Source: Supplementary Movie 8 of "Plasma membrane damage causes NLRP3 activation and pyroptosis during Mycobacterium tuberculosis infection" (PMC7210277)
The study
The authors use live single-cell imaging of THP-1 cells (a human monocytic line, differentiated into macrophages with PMA) to study how Mycobacterium tuberculosis and other triggers act on the NLRP3 inflammasome and on cell survival.

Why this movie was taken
It shows a non-infected comparison, with LPS plus nigericin (a potassium ionophore and standard NLRP3 activator) as the stimulus. The cells carry a CRISPR knockdown of gasdermin D (GSDMD), a pore-forming protein cleaved by caspase-1; a companion movie shows cells without the knockdown. Green is ASC-mNeonGreen, the tagged inflammasome adaptor protein. Red is TMRE, a dye that accumulates in mitochondria in proportion to their membrane potential. There is no nuclear or cell-death dye listed. Single-panel confocal time-lapse; the printed clock runs from 0.00 to 18.15 min over 56 frames, about 20 s apart. How time zero relates to nigericin addition is not stated. Scale bar 10 µm.

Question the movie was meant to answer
How do the ASC signal and the mitochondrial TMRE signal behave over time in a stimulated cell with reduced GSDMD?

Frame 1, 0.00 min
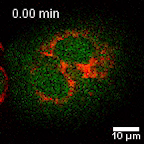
This macrophage is primed but has not yet assembled an inflammasome: ASC-mNeonGreen is still dispersed, with no speck visible in this plane. ASC fills two rounded, TMRE-free areas, most likely nuclei, and thins out into the surrounding cytoplasm. They could belong to one binucleate cell or two tightly apposed cells; without a nuclear or membrane marker I can't tell. Mitochondria wrap these areas and crowd between them, and their strong TMRE retention shows that they still hold a membrane potential. A neighbour at the field edge also has charged mitochondria.

From other work, LPS raises NLRP3 and pro-IL-1β, and nigericin then lets potassium out in exchange for protons, which activates NLRP3. NLRP3 nucleates ASC, whose domains polymerise and draw the soluble pool into usually one micron-sized speck per cell, where caspase-1 is activated. Caspase-1 cleaves GSDMD, and its N-terminal fragments perforate the plasma membrane and reportedly mitochondrial membranes too, leading to pyroptosis.

Speck formation lies upstream of GSDMD, so the knockdown should spare it. The test is whether mitochondria keep their potential afterwards. Residual GSDMD, other caspase-1 targets or nigericin itself, an ionophore that can act on mitochondria directly, could still affect TMRE.

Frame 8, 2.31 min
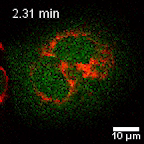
The macrophage stays in the pre-assembly state: over these 2.3 min ASC-mNeonGreen remains dispersed through the presumed nuclei and cytoplasm, with no speck and no steady draining of the soluble pool in this plane. In other work, ASC polymerisation is close to all-or-none and the soluble pool collapses within minutes of nucleation, so the cell has probably not yet crossed that threshold, although a speck outside the focal plane can't be excluded.

The mitochondria keep their perinuclear arrangement and their TMRE, with only small local rearrangements, so they remain energised. This doesn't show that nigericin is inactive. It swaps potassium for protons without moving net charge, so at mitochondria it mainly dissipates the pH gradient and can leave the membrane potential intact or even raise it. Because no speck has formed, the retained potential can't yet be credited to GSDMD loss; this interval serves as the baseline.

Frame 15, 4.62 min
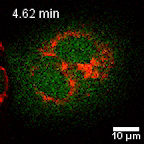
The macrophage still hasn't assembled an inflammasome: ASC-mNeonGreen stays dispersed through the presumed nuclei and cytoplasm, with no speck in this plane and no collapse of the soluble pool. Whatever priming and potassium loss have done so far, they have not visibly pushed ASC past its nucleation threshold.

The mitochondria remain energised, and cell-wide TMRE is about 7% higher than at the start. That is small, but it runs against early depolarisation. Nigericin could explain it, since collapsing the pH gradient is reported to hyperpolarise mitochondria (PMC4632293); continued dye loading or a slight focus change could too. The network itself has barely moved. Along the inner side of the lower nucleus, the two mitochondrial patches were already present at the start, and the faint strand joining them strengthens and weakens from frame to frame, as expected for thin mitochondria moving in and out of the optical section rather than for lasting fragmentation. With no speck yet, none of this can be attributed to GSDMD or to its knockdown.

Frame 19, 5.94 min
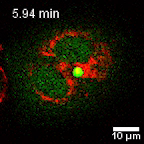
The macrophage has crossed the nucleation threshold and assembled an inflammasome. ASC-mNeonGreen is still dispersed at 5.28 min, a compact speck lies in the cytoplasm between the two nuclei at 5.61 min, and by 5.94 min it is much larger and brighter. This abrupt onset fits prion-like polymerisation, in which a seed, presumably NLRP3 here, recruits soluble ASC faster than new seeds form. The cytoplasm near the speck is darkening, while both nuclei keep much of their ASC, probably because nuclear ASC must first exit. A single speck is compatible with one binucleate cell; matching loss from both nuclei would strengthen that reading.

The speck abuts the main mitochondrial cluster, perhaps near the microtubule-organising centre, where other work places NLRP3 specks. Those mitochondria keep their TMRE, so assembly neither required nor immediately caused depolarisation. The speck's yellowish core is probably signal overlap or bleed-through, not evidence of enclosed mitochondria. The GSDMD test starts now, although caspase-1 activity itself isn't reported.

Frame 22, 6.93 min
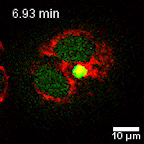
The macrophage is now feeding its inflammasome mainly from cytoplasmic ASC. The speck keeps enlarging, but most of the gain comes early and growth then slows as the surrounding cytoplasm empties, as expected if the supply of soluble ASC is becoming limiting. Its apparent width of about 5 µm is probably inflated by saturation.

Both nuclei still hold diffuse ASC and now stand out sharply against the drained cytoplasm. ASC-mNeonGreen, at roughly 50 kDa, would cross nuclear pores slowly, so nuclear exit is probably the slower step. Depletion around both nuclei, with only one speck visible, favours a single binucleate cell, though a second speck out of plane remains possible.

The mitochondria keep strong TMRE, even beside the speck, more than a minute after it appeared. That fits reduced GSDMD pore formation, but it is early: caspase-1 may still be activating. The yellow core spreads as the speck grows, supporting bleed-through.

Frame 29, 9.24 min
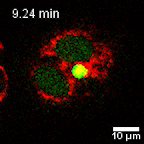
The inflammasome has entered a slow, supply-limited phase. The speck widens only slightly, while diffuse ASC-mNeonGreen falls to under a fifth of its starting level in the cytoplasm near the speck and to about two-thirds in both nuclei. This supports the earlier idea that nuclear ASC leaks out slowly and is captured on reaching the cytoplasm. Bleaching should contribute little, because the nuclei barely faded before nucleation. Similar fading in both nuclei with one visible speck again favours a binucleate cell. The nuclei still hold ASC, so recruitment is incomplete; saturation may hide further packing inside the speck.

The mitochondria remain energised more than 3.5 min after the speck appeared. TMRE is strong beside the speck and around the nuclei, and slightly brighter overall than before assembly. In the companion movie of a nigericin-treated cell without the knockdown, mitochondrial TMRE collapses within about 2 min of the speck appearing, so this cell has already outlasted that delay. Because TMRE uptake also depends on plasma-membrane potential, its retention argues against a large loss of membrane integrity so far. Reduced GSDMD pore formation would explain this, although with one cell on each side, slower caspase-1 activation here remains possible.

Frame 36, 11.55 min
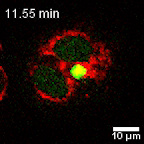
The speck has stopped widening, yet the nuclei are still giving up ASC, and the macrophage around them remains energised about 6 min after nucleation. Diffuse ASC-mNeonGreen in both nuclei has dropped to about half its starting level, falling by roughly a tenth per minute, while the emptied cytoplasm stays empty. So exported ASC is apparently captured as fast as it arrives, and saturation probably hides its packing into the speck. Bleaching is an unlikely main cause, because the same nuclei barely faded in the five minutes before nucleation.

The mitochondria hold their TMRE and their arrangement around both nuclei, including those touching the speck, and the signal continues to rise slowly rather than fall. Depolarisation has therefore neither spread from the speck nor begun cell-wide. Both nuclei keep their shape, and their gradual fading shows no sudden escape of soluble protein, as rupture of the plasma membrane would probably cause. Small GSDMD pores, or repaired ones, could still go unseen. The cell has now held its potential about three times longer than the cell without the knockdown in the companion movie, which is consistent with protection, though caspase-1 activity is not reported.

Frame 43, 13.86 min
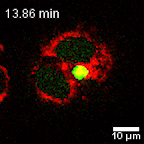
The macrophage holds a full-sized inflammasome and charged mitochondria side by side more than 8 min after nucleation. The speck no longer measurably widens and stays docked against the mitochondrial cluster. Its small displacement is shared by the nuclei and the neighbouring cell, so it is drift rather than transport. The nuclei, however, are still draining: ASC-mNeonGreen in both is now below two-fifths of its starting level and keeps falling by about a tenth per minute. Nuclear export therefore continues to feed ASC into the cytoplasm, where none builds up, so slow capture by the speck is the likely fate.

TMRE remains strong beside the speck and around both nuclei, and averages over a quarter more than at the start. The peripheral part of the cluster looks a little more granular, with dark gaps, but its overall signal has risen, so this is local rearrangement or sharper focus rather than depolarisation. The nuclei show no gross swelling or collapse. An assembled speck is therefore not enough by itself to discharge mitochondria on this timescale, whereas the cell without the knockdown in the companion movie lost its TMRE within about 2 min. If caspase-1 is active, which remains unmeasured, the missing step is plausibly GSDMD pore formation.

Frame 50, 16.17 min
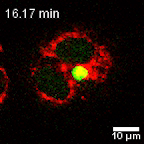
The macrophage keeps its inflammasome and its charged mitochondria together about 10.5 min after the speck appeared. The speck neither widens nor leaves the mitochondrial cluster. Both nuclei are down to about 30% of their original ASC-mNeonGreen and are still fading, so recruitment is tailing off with the shrinking nuclear pool rather than stopping at a fixed level. The nuclei keep their form, with no sign of gross swelling or collapse.

TMRE remains strong beside the speck and around both nuclei, about 30% brighter on average than at the start. The gaps noted earlier in the peripheral cluster shift without widening into a depolarised zone, which favours local movement or focus over progressive damage. The rise suggests hyperpolarisation, perhaps from nigericin collapsing the pH gradient, although continued dye loading can't be excluded. A maintained potential doesn't prove normal respiration, since ATP synthase running in reverse can sustain it using glycolytic ATP.

The result so far is an absence of rapid mitochondrial collapse, not proof of survival. In other work, GSDMD-deficient cells still die, for example through caspase-1 cleavage of Bid and downstream caspase-3 (PMC6505044), and GSDMD-deficient macrophages lost mitochondrial potential as early as 30 min after inflammasome activation (PMC7190276). This recording is probably too short to exclude that.

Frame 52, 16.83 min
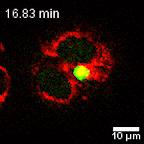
The macrophage stays in its post-assembly plateau, now about 11 min after the speck appeared. The speck keeps its size and its contact with the mitochondrial cluster. Its small displacement is shared by both nuclei and the neighbouring cell, so it is drift rather than transport. The faint nuclear ASC-mNeonGreen remnant doesn't measurably change.

The mitochondria remain charged around both nuclei and beside the speck. TMRE looks slightly softer in places, notably in the sparse mitochondria on the outer side of the lower nucleus, but a small focus shift accompanying the drift would probably explain this. Early depolarisation should instead lower the signal progressively, and if it followed plasma-membrane permeabilisation it should affect the whole cell; neither is seen over these 40 s. The interval therefore extends the period of retained potential without adding new evidence about whether caspase-1 is active or how much GSDMD remains.

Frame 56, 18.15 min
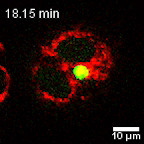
The macrophage ends the recording with a full-sized inflammasome and energised mitochondria coexisting about 12.5 min after the speck appeared. The speck neither widens nor leaves the mitochondrial cluster. The nuclei have drained to about a quarter of their original ASC-mNeonGreen and have not yet levelled off, so little soluble ASC is left to recruit.

The mitochondria keep strong TMRE beside the speck and around both nuclei, roughly a third brighter than at the start. The slight softening noted at 16.83 min has not progressed, which supports a focus change over early depolarisation. The neighbour at the field edge, with no speck in view, also stays charged and brightens. It shares the same medium, so nigericin by itself has apparently not discharged mitochondria here, and the shared rise suggests a cause other than the speck, such as nigericin-driven hyperpolarisation or continued dye loading.

In this cell, then, ASC assembly is uncoupled from rapid mitochondrial collapse. In the companion movie without the knockdown, TMRE was lost within about 2 min of speck formation, so reduced GSDMD pore formation is the likely explanation, with one cell per condition and caspase-1 activity unmeasured. Slower death after the recording remains possible: in the companion movie of an infected GSDMD-knockdown cell, TMRE outlasted the speck by tens of minutes but was eventually lost.

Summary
NLRP3, activated by potassium loss, nucleates ASC, which polymerises into a speck that activates caspase-1. Caspase-1 normally cleaves GSDMD into pore-forming fragments. In this GSDMD-knockdown macrophage, ASC-mNeonGreen stayed dispersed through the cytoplasm and two presumed nuclei until 5.28 min. A single speck appeared by 5.61 min and was about 4 µm across by 5.94 min. It drained the cytoplasm within the next few minutes, reached an apparent 6 µm by 9.24 min, then stopped widening, although saturation exaggerates its size and hides late packing. The nuclei lost ASC more slowly, by roughly a tenth per minute, reaching about half at 11.55 min and a quarter at 18.15 min without levelling off. Mitochondria kept strong TMRE throughout, even beside the speck, for about 12.5 min after assembly. The signal rose gradually by about a third, starting before the speck. The nuclei showed no gross swelling or collapse. Inflammasome assembly therefore proceeded without rapid mitochondrial depolarisation, which fits GSDMD acting downstream of the speck.

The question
The ASC signal switches abruptly from diffuse (0.00–5.28 min) to a single speck (5.61–5.94 min), which grows until about 9 min and then persists. TMRE stays strong from 0.00 to 18.15 min; the frames at 5.94, 9.24, 16.17 and 18.15 min show charged mitochondria beside the speck. In the companion movie of a cell without the knockdown, the speck appears at about 8.25 min and TMRE has collapsed by 9.90–10.23 min, together with the remaining diffuse ASC. The knockdown cell thus kept its potential at least six times longer than that cell did. This agrees with other work in which GSDMD-deficient macrophages kept their mitochondrial potential after LPS transfection (PMC6294780). The comparison is one cell per condition, with no caspase-1 readout, residual GSDMD measurement or death dye, so it supports the role of GSDMD without proving it. Later death is not excluded: an infected knockdown cell in another companion movie eventually lost its TMRE.

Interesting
1. Cytoplasmic ASC near the speck was largely gone by 9.24 min, whereas the nuclei were still draining at 18.15 min. Nuclear export may limit late recruitment. I am confident in the order and moderately confident in the cause; the nuclei barely faded before nucleation, so bleaching should be minor. Photobleaching nuclear ASC, blocking export, or tagging ASC with nuclear-import or nuclear-export signals would test it.

2. Two presumed nuclei lost ASC in parallel while one speck formed. A shared cytoplasm would mean that one nucleation event can consume the ASC of a binucleate cell, suppressing a second. I am moderately confident, since there is no membrane marker and only one plane. Membrane and DNA dyes with z-stacks, counting specks in mono- and binucleate cells, would test it.

3. TMRE rose by about a third, and a neighbour without a visible speck brightened too. Nigericin can hyperpolarise mitochondria by collapsing their pH gradient (PMC4632293), but dye loading or focus could contribute. I am confident of the rise and not of its cause. A no-nigericin control and a ratiometric or pH reporter would separate these.

4. The speck formed and stayed against the densest mitochondrial cluster, without local depolarisation. Mitochondria could help position nucleation, or both may simply gather near the microtubule-organising centre, to which NLRP3 is reported to be driven (PMC5493753). I am confident of apposition in this plane but not of contact or function. A centrosome marker, microtubule disruption and electron microscopy would separate these possibilities.

